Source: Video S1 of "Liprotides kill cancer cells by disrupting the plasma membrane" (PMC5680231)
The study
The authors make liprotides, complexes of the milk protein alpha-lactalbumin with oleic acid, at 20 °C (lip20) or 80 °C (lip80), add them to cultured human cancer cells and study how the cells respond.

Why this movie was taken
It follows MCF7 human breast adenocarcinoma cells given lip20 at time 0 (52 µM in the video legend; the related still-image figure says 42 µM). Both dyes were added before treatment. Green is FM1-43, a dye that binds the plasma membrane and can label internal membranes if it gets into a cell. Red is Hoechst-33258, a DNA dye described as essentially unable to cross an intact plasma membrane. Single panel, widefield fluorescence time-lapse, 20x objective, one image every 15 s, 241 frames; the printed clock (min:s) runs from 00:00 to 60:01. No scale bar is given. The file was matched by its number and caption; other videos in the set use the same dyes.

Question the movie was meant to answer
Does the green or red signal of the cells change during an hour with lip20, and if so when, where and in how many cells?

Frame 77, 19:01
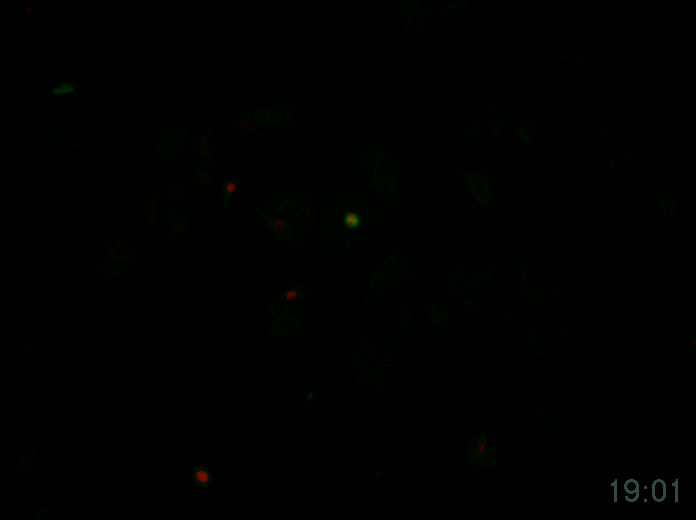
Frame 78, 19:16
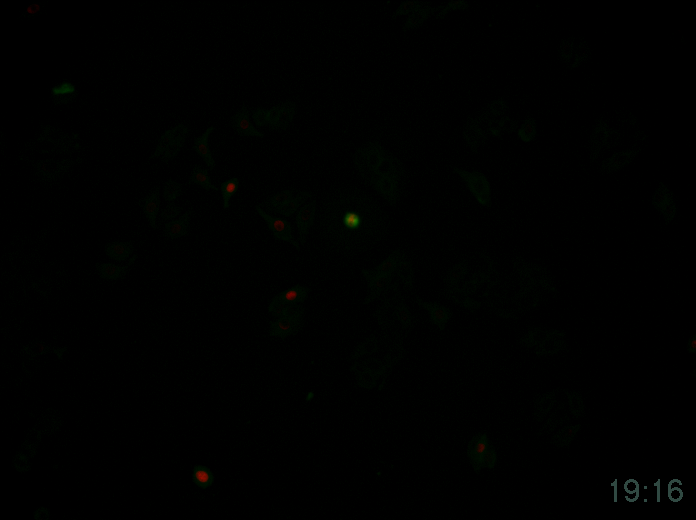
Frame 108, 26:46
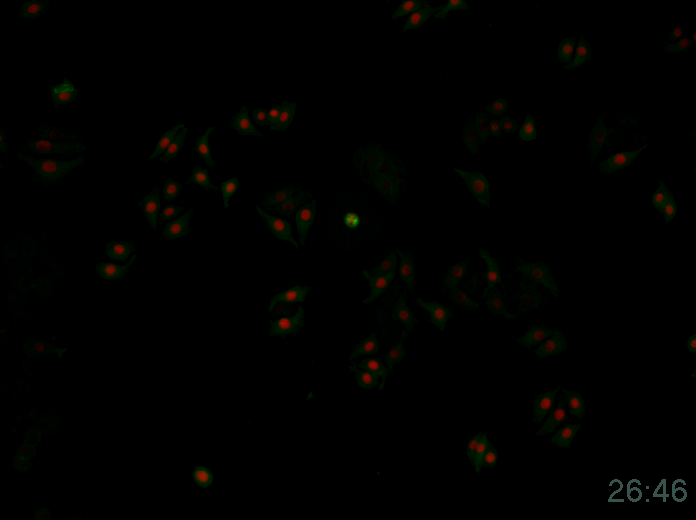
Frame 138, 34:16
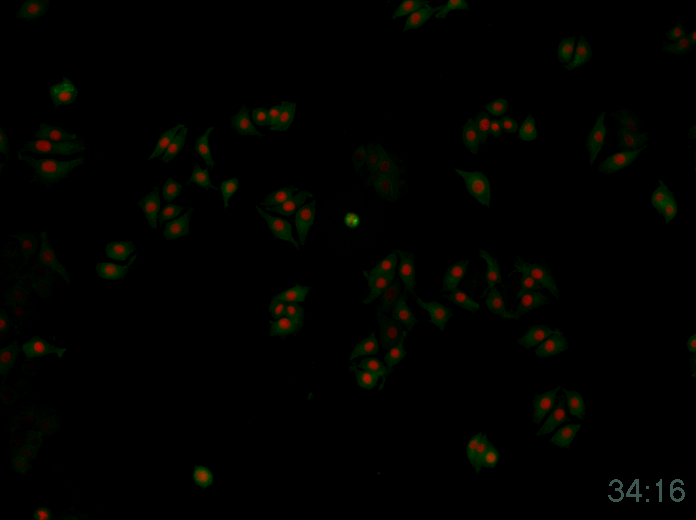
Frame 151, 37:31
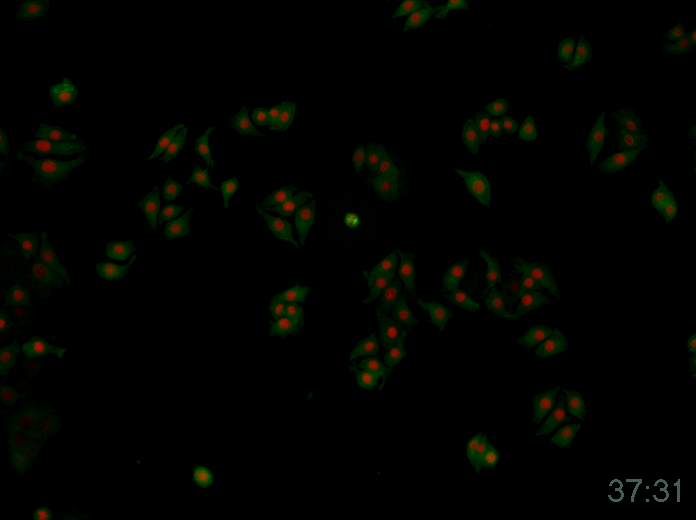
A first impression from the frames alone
Barrier failure has two steps: FM1-43 gain comes first, then a cell-by-cell transition admits Hoechst. Seen: FM1-43 rises in cell bodies from about 06:30. The first new Hoechst nucleus appears near 14:00, and others follow individually until 60:01, many after a weak seep and then a fill lasting minutes. The spindle cell is among the brightest in FM1-43 yet excludes Hoechst until about 24:00. Established: oleate complexes can transfer fatty acid to membranes. Inference: FM1-43 insertion reports early bilayer perturbation, while Hoechst entry needs a separate event such as lesion growth or failed repair. FM1-43 level alone does not set the time of failure. The main unexplained feature is the spread from 14 to 60 min in cells sharing one dish.

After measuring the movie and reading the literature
Cells seep dye first, then suddenly burst
In cancer cells given a milk-protein and oleic-acid complex, a DNA dye first seeps weakly into the nucleus for minutes and then floods in abruptly, often from one side (61 of 81 cells here); in a companion movie with a related complex, 16 of 22 cells seeped dye first and then lost their fluorescent protein within about 45 seconds as the flood began.

What cannot be tested comes first. No movie shows FM1-43 in untreated cells, none varies or labels oleate, and none images a hole. The proposed cause of the early stage is therefore open.

The reader saw FM1-43 rise before Hoechst lit nuclei one by one, and proposed two separate events. The pixels support two stages. In about 90 cells green climbs slowly before Hoechst and about five times faster after. Red itself has a weak seep to about 5% of final brightness, then a fill more than five times steeper in 97% of 89 cells. The spindle cell is third in early FM1-43 but only 45th of 89 to fail, at 24.5 min; it seeps earlier, so it does not strictly exclude Hoechst.

One claim needs changing. FM1-43 uptake is informative: greener cells fail earlier (rho -0.76; -0.63 after allowing for final green, position and crowding). It is not a fixed threshold, and within touching groups the link is weak. Crowded cells fail later, which explains part of the spread.

Magnified red shows something more: nuclei fill from one side. The far edge lags by over 0.5 min in 61 of 81 cells, against 0 of 81 on the perpendicular axis. The side is unrelated to nucleus position within the cell or the nearest free edge. FM1-43 gain is greater on that side in S1 and S4, not in S2 or S5. A breach dominated by one place is the best inference.

The best independent test is S3, with cytosolic GFP and no FM1-43. In 16 of 22 separate objects Hoechst seeps first, then GFP starts to go within 1 min of the Hoechst kink and is gone in 0.75 min or less (23 of 27 traces for the kink match). So the kink is usually where the barrier to protein fails. Exceptions lost GFP slowly or early, and S3 used lip80 at four times the concentration, so lip20 is not tested for protein.

The sharp step repeats in S2, S3 and S4, but S5 is mostly gradual (5 of 37 sharp) and S2 fronts are weak (22 of 77). A direct seep-versus-fill polarity test failed in S1 and S2, where the seep is clipped, and passed in S4. Early green may partly be normal dye loading.

The paper gives PI curves, stills, GFP release and annexin recruitment; Fig 5c shows faint Hoechst before annexin moves, unremarked in passages read. Small leak before sudden rupture is known in pyroptosis (PMC6294780) and hinted at in HAMLET vesicles (PMC4642337). This is a new case of a known kind.

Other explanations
(a) Early green is ordinary FM1-43 loading, or cells unmasked as medium haze falls. Haze falls (median 21 to 1 by about 6 min) and S2 shows plain surface and junction staining before Hoechst. Background-subtracted traces still rise, so unmasking alone fails; normal loading cannot be excluded. 0.4 for much of the early rise.
(b) Continuous permeability, with the kink due to DNA binding or display clipping. Against: the kink is present in S3 and S4, not clipped to black, and protein is lost at it. For: S5. 0.1.
(c) Whole-surface leak with an off-centre nucleus producing the one-sided fill. Tested: front direction is unrelated to nucleus offset (S1 31/69 positive, p=0.38; S2 33/56, p=0.55; S4 16/49, p=0.16) or nearest free edge (p 0.45-0.64). In S4 only, an earlier test found fronts pointing away from neighbours (cos 0.34, n=48, p=0.0009; S1 0.04, S2 -0.07). Cell height is not measured. 0.15.
(d) Crosstalk or channel offset. Against: random directions, nuclear-shaped seep, same kink without FM1-43. 0.03.
(e) Timing set by crowding or cell thickness rather than membrane state. More neighbours, later failure (rho 0.48, 0.57, 0.70 in S1, S2, S4). Partial early-FM1-43 correlation: S1 -0.63, S4 -0.39, S2 only -0.20 (p=0.07). 0.5 as a contributor.
(f) Phototoxicity. PBS gives low PI in Figs 2a and 4b, but not under this imaging. 0.1.
(g) Death spreading between neighbours: fronts do not point to the earlier-filled neighbour (cos 0.12, n=58, p=0.16). 0.05.

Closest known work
Nearest: PMC6294780 (opened), pyroptotic macrophages: restrictive pores, swelling, then 'sudden rupture of the plasma membrane and full permeability to intracellular proteins'. Same two-stage order; differs in trigger (gasdermin), cell type, 3-min sampling; no one-sided nuclear fill in the passages read.
PMC4642337 (opened): HAMLET on giant vesicles; tubulation without NBD-glucose entry, leakage only on vesicle collapse; A549 blebs sometimes polarised. Same compound family; no cell-by-cell dye/protein timing in the passages read.
PMC13076691 (opened): bacterial protein-oleate complex makes plasma-membrane vesicles leak 70-kDa dextran; no two-step kinetics in the passages read.
Abstract only: PMC8167089 (ferroptotic nanopores before bursting), PMC3591364 (HAMLET cation current by about 1.4 min), PMC2826418 (HAMLET perturbs artificial membranes).
Left as new: the seep-then-failure order with protein retained, in liprotide-treated cells; the one-sided nuclear fill; early FM1-43 ranking failure time.

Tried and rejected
Fixed FM1-43 threshold: rejected (6-fold spread at kink). FM1-43 unrelated to timing: rejected (rho -0.76 S1, -0.46 S2, -0.68 S4), though within touching groups it is weak in S1 and absent in S2. Neighbour-to-neighbour spread: no directional sign. Off-centre nucleus or nearest edge as cause of fronts: no relation in S1, S2, S4. Channel misregistration: rejected. A seep-versus-fill dipole comparison went against me in S1 (fill larger in 21/46, p=0.13) and S2 (4/41, p=1e-7 the other way); I attribute this to noise in the clipped, faint seep; in unclipped S4 fill was more polarised (47/62, p=4e-6). I therefore used near/far delay with a perpendicular control. Front-side FM1-43 gain absent in S2 and S5; null in S3, where there is no FM1-43. S5: first pipeline kept 12 cells, redone with 37; sharp kink in 5. Five of 27 S3 traces are exceptions in loss timing or speed.

